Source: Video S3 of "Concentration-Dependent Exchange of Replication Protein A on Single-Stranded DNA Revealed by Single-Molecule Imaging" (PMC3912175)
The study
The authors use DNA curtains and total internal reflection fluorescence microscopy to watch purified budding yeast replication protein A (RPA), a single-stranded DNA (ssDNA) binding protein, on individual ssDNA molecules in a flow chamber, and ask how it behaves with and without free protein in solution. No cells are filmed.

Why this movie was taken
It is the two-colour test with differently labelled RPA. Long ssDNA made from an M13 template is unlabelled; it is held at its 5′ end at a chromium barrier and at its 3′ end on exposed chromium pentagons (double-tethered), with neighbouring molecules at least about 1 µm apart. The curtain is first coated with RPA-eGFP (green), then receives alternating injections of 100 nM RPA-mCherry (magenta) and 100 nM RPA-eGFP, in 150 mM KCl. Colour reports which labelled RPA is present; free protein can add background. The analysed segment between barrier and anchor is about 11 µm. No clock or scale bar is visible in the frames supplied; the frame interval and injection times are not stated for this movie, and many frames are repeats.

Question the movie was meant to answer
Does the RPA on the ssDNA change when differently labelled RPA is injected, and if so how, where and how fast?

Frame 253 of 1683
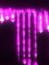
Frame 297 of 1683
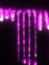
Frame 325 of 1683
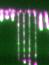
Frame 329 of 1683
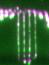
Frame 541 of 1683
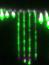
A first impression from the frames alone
The response to paused flow changes from full recoil to a sideways swing at nearly full length. Seen: in the first two incubations the body collapses to a compact spot at the barrier (97, 145, 337 to 433). In later ones it stays elongated and leans toward its neighbour (721, 913 to 1009), reaching nearly perpendicular and touching it at 1249, with only a slight lean at 1537. Established: a flexible polymer held at one end recoils entropically when flow stops. Inference: the later behaviour is that of a stiffer or condensed object, or of a body with a second weak attachment. The repeated direction suggests a sideways residual flow or a link to the neighbour. The notes explain the swings by flow pauses but not the loss of recoil.

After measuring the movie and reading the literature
Free DNA bundles shorten and lose their recoil
In one movie, a bright bundle of protein-coated single-stranded DNA held at one end springs back when flow is first paused, but it shortens over the rounds until later pauses bring little retraction and, in some, a tilt towards the neighbouring bundle.

Single-stranded DNA held at one end should stretch along the flow and coil back when flow stops. The first reader saw a dense body coil back in the first two pauses and later only tilt at nearly full length, and proposed stiffening, condensation or a second attachment.

Two parts do not hold as written. The later body is not at its original length, and the tilt is not confined to late pauses: pause 2 already bends right, pause 3 wavers, and a sustained lean onto the neighbour is clear in only 2 of 6 pauses.

What is seen is simpler. The tip during pauses changes little (18.5 to 16 px), while the tip under flow falls from at least 55 px as RPA-mCherry arrives to 33, 24, 23, 20, 20 and 18 px after successive pauses. Retraction shrinks from 14 to 0-3 px because little stretched length is left. Three of three measurable left bodies also shorten and lose recoil, making 4 of 4 in this one movie; only 1 of 4 clearly swings. Fluctuations above the barrier, probably wandering free ends, also disappear after pause 2. Flow strength is not the cause: free protein washes out alike after all six pauses.

The cause is not proved. I favour compaction into short stubs, at about 60%. From round 2 to 6 the unsaturated red signal of 4 of 4 bodies relative to the anchored strands does not fall while they shorten, which argues against DNA loss, though it is an indirect measure. Against it, the thresholded area falls, the width rises and then falls, and in the round-1 wash the internal bands barely converge; loss from the end fits the later part as well or slightly better. Saturation blocks any mass test across pause 1, the largest change. Breakage therefore stays a serious rival. Stiffness, salt reversal and a link to the neighbour are untested.

The source text I read does not discuss these bodies, and Fig. 5B shows only anchored strands. Fig. 5C, a single kymograph with SSB, shows a similar decline in length. The nearest paper, PMC10313831, shows recoil at flow stop and M13 ssDNA compaction that more RPA reverses; compact RPA-ssDNA without force is also published. Left as new is shortening despite repeated 100 nM RPA, in four bodies of one movie: mainly a caution for those using crowded single-tethered curtains.

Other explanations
1. Breakage or loss of DNA from the free end (about 25% as main cause; may act with compaction, especially in round 1). For: bands near the barrier stay put and a cut model fits late in the round-1 wash; area falls. Against: signal ratio to the strands is stable from round 2 to 6 in 4 of 4 bodies. Not testable across pause 1.

2. Residual flow differing between pauses (about 5% as main cause). Against: clearance starts 24-27 frames after all six resumes and decays alike; no consistent rightward strand shift; it cannot shorten the flow-on body. A slow local flow biasing the lean is not excluded.

3. Stiffening at constant length (about 5%). Against: length is not constant. Stiffness was not measured.

4. Second attachment or link to the neighbour: could add to the swing (about 50% in pauses 4-5), not explain shortening. For: sustained lean to the neighbour; gap signal off/on 173/94 (pause 5), 68/47 (pause 4). Against: blur of two bright bodies gives the same; pause 2 shows no gap increase (133/138); the body returns downstream at once.

5. Bleaching or display scaling (about 5%). Relative half-maximum tips fall too, but saturation limits this check.

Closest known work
Nearest: PMC10313831 (passages opened). Same: RPA-ssDNA in curtains retracts to the barrier when flow stops; M13 ssDNA at low RPA is about 80% compacted relative to low-complexity ssDNA, and re-extends with more RPA. Differs: no repeated pauses with loss of recoil; its compaction is reversible by RPA. Left as new: only that 4 of 4 measurable free-ended bodies in one movie shorten despite repeated 100 nM RPA.

PMC3912175 (source, opened): Fig. 5C shows a similar undiscussed decline; differs by SSB alternation.

PMC4365408 (passages opened): RPA-DBC-bound M13 ssDNA forms tight aggregates without force and extended, stiffer complexes under force. Differs: AFM and tweezers, no flow cycles.

PMC7430644 (passages opened): RADX condenses RPA-ssDNA and captures ssDNA in trans. Differs: needs RADX.

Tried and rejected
Pump-rate change (washout alike in 6 of 6). Fluctuation as stiffness: falls in flow-on too, with dimming. PCA length and angle: unreliable when the body is round. Total mass: saturated in most rounds; only the unsaturated red ratio of rounds 2, 4, 6 kept. Band convergence test: inconclusive, leaning towards end loss late in the wash. Strand deflection as a residual-flow probe: no consistent rightward shift, but taut strands are weak probes. My earlier statement that the body becomes steadily wider and denser is withdrawn. Checks failed on the blank frame.

